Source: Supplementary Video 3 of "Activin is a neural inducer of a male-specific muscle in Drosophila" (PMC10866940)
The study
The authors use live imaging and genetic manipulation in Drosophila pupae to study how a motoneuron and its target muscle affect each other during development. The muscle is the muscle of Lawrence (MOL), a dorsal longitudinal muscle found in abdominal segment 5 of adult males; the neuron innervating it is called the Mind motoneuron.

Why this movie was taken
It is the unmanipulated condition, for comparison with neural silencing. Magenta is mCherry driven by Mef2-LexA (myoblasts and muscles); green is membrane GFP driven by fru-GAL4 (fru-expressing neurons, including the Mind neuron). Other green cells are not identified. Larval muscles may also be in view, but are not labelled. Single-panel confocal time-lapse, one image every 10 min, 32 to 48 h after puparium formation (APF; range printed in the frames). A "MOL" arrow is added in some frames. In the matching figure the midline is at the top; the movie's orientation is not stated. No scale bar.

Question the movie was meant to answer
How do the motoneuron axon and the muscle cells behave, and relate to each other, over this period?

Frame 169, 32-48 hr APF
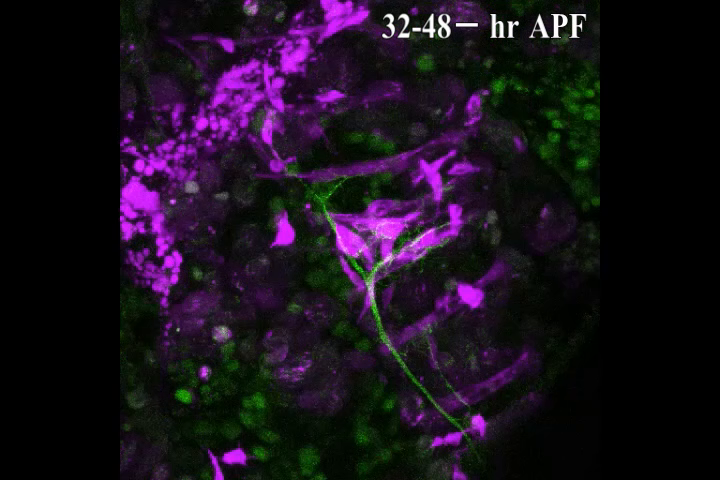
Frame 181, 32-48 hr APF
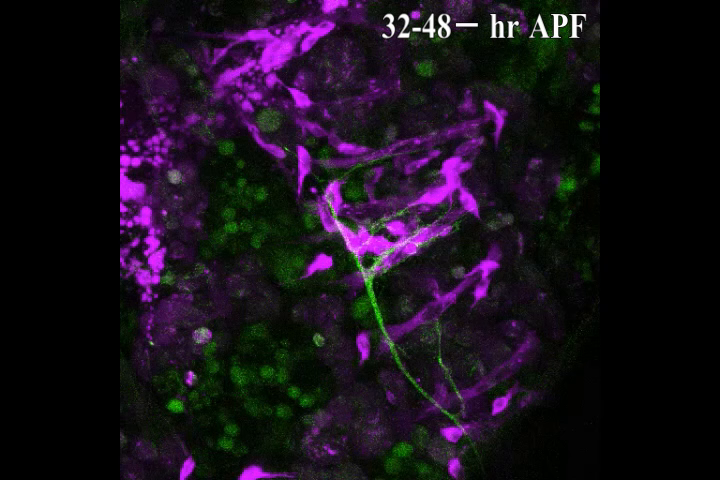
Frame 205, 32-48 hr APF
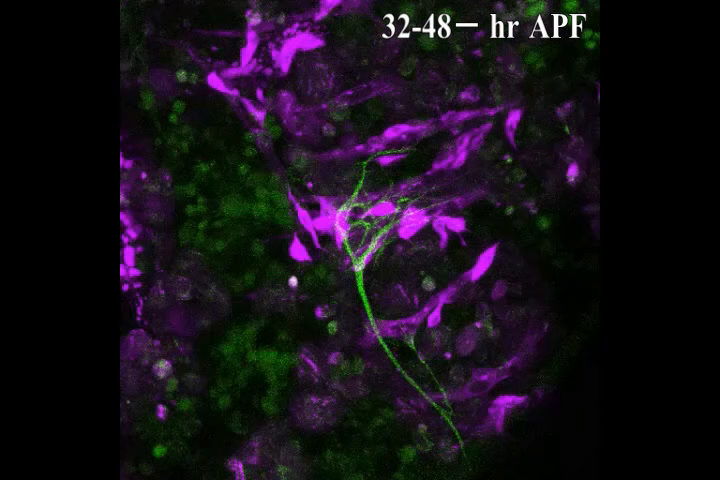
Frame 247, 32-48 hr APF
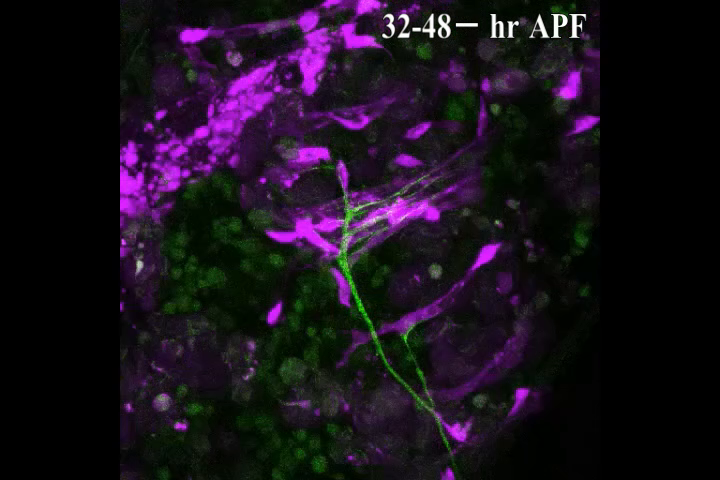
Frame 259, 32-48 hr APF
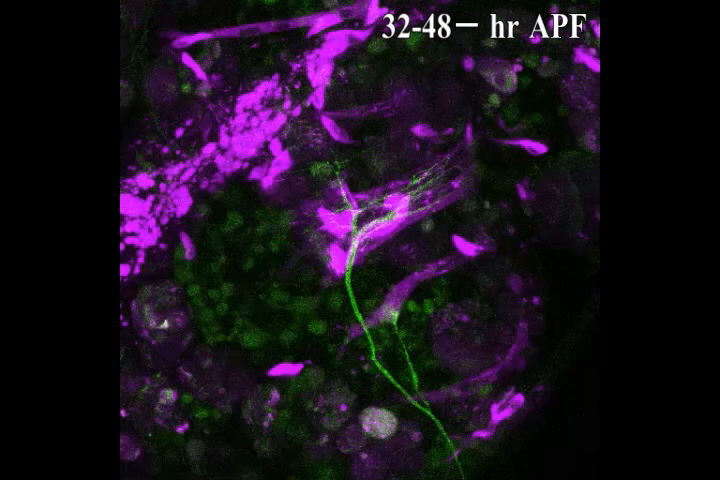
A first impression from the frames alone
Myoblasts queue on a straight track that continues the nerve's axis, then pour into the MOL base. Seen: several spindle cells line up nose to tail on a thin, dim, nearly straight mCherry strand that meets the trunk. Fine GFP filaments had run forward from the trunk tip in roughly this direction earlier. By about frames 247-264 the queue is gone and a dense cluster sits at the MOL base. Established: adult abdominal myoblasts migrate along nerves. Inference: a track not labelled by fru (another nerve, trachea, matrix or tissue boundary) may guide both the exploring axon and the incoming cells, providing a second supply route from beyond the nerve's end and not only along the Mind trunk.

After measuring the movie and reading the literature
Queue of muscle precursors seen, direction unproven
Beside a growing male-specific fly muscle, precursor cells briefly line up on a thin strand of muscle-lineage material, but one movie does not show that the strand carries them into the muscle.

The muscle of Lawrence (MOL) goes on growing after its neighbours stop, so where its late cells come from is a fair question. The first reader saw spindle cells queued on a line from a debris mass to the MOL base, and proposed an unlabelled track guiding both axon and cells.

The decisive test came out against that. If the line carries cells to the MOL, cells on it should approach the nerve fork more than cells elsewhere. They do not: 6 of 11 steps on the strand are toward and 2 away, against 73 and 26 of 144 elsewhere. Eleven steps is little power, so a small effect remains possible. One cell can be followed by eye from 192 to 73 pixels from the fork, but it touches another at one timepoint, and automatic linking gives a near-stationary alternative. So no cell was followed all the way without ambiguity, and at least one went the other way.

What is seen is more modest. For about 90 minutes (frames 183-237, roughly 37-38.5 h by the nominal clock) a thin dim mCherry strand runs from the midline side to the MOL base. At two timepoints bright cells are nearly confined to it. Then one clump near its lower end moves into the base. The base was already full earlier, emptied, and refilled, while larval muscle came back over the upper track, so 'the queue poured in' is not shown.

The line continues the nerve's axis only early; when the queue is clearest the upper trunk stands at 88-100 degrees. Nor is it simply unlabelled: it contains mCherry, and earlier a GFP filament from the nerve tip ran along it, brighter than bleed-through allows.

The simplest reading is the anterior margin of the muscle ladder, where neighbouring fibres end and leftover myoblasts sit. Movie S1 shows muscle-lineage bridges in the same place that later disappear, though thicker and earlier. Movie S2 shows only occasional cells there, and silenced Movie S4 no queue in the frames viewed; with one animal and different timing, no dependence on the nerve can be claimed.

The source paper does not report the row; Fig. 4 jumps from 36 to 40 h. Myoblast migration along nerves toward the midline is known. What is left as new is a brief row of cells on a muscle-lineage strand, in one movie. Its direction, fusion with the MOL and guidance are untested.

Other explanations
1. The Mind axon's own exploratory filament pioneers the line (0.2 as main cause, compatible with the rail). For: a GFP filament runs from the trunk tip along the line at t27-31, peak 31-45 against flanks of 19-21, where saturated red cells add only 16-20 green counts and the line's red is only 39-57. Short GFP filaments also meet the lower strand at t36-37. This contradicts 'not labelled by fru' for the early line. Against: no excess at t33 where measured (25 v 29), while the strand is present.
2. Unlabelled track (other nerve, trachea, matrix, tissue edge), the first reader's choice (0.1). For: the line is a sharp tissue edge. Against: the visible strand has mCherry, and no other structure is seen; no marker tests it.
3. Cells moving without regard to the line, plus field and fork drift (0.35 for the apparent inflow). For: same step statistics on and off the strand; a round green body beside it seems to move the same way at t32-35 (by eye; automatic tracking lost it); cells also reach the base from off the line at t28-32. Against: confinement at t35-36; whole-field drift t30-37 is only about 17 px left and 3 px up, which does not explain the confinement.
4. Focus or covering explains the disappearance. For: larval muscle and saturation rise at t39-43. Against: the clump's move into the base at t40-42 is outside the covered area.
These are not exclusive, so they do not sum to 1.

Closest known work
Nearest: PMC10866940 (source, opened): same kind of preparation; axon and myoblasts move together toward the midline. Left as new: a short-lived row of cells on an mCherry strand between the MOL and the midline side, with its function unknown.
PMC4095857 (opened, passages): live imaging of control adult abdominal muscles; unfused myoblasts leave lateral positions at 13 h APF along the dorsal nerve towards the midline, fuse at 20-26 h while migrating, and coalesce into groups. Same tissue and nerve association; no MOL, no later row or return described in the passages read.
PMC7190187 (opened, passages): states that myoblasts migrate along motor nerves and that innervation is required for male-specific muscles, citing Currie and Bate 1991 (not opened).
PMC5769643 (abstract only): myotube migration on the testis, a different tissue. Searches 22-25, 30, 31 and 36 found no report of this row or of myoblasts returning to the MOL.

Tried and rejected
On- versus off-strand control for direction: no difference, which withdrew my earlier claim of a return movement. Hand track of one cell: not unique, because the linker gives a near-stationary alternative through t36. Whole-field drift correction: tissue layers move differently, so fork distance was used, but the fork also drifts, so raw steps are given too. Straight-line kymograph: too crowded. Green-body tracking failed from t34. MOL-base area showed no simple fill. S1 is saturated, so its bridge cells could not be tracked. Duplicate frames and bleed-through were checked.

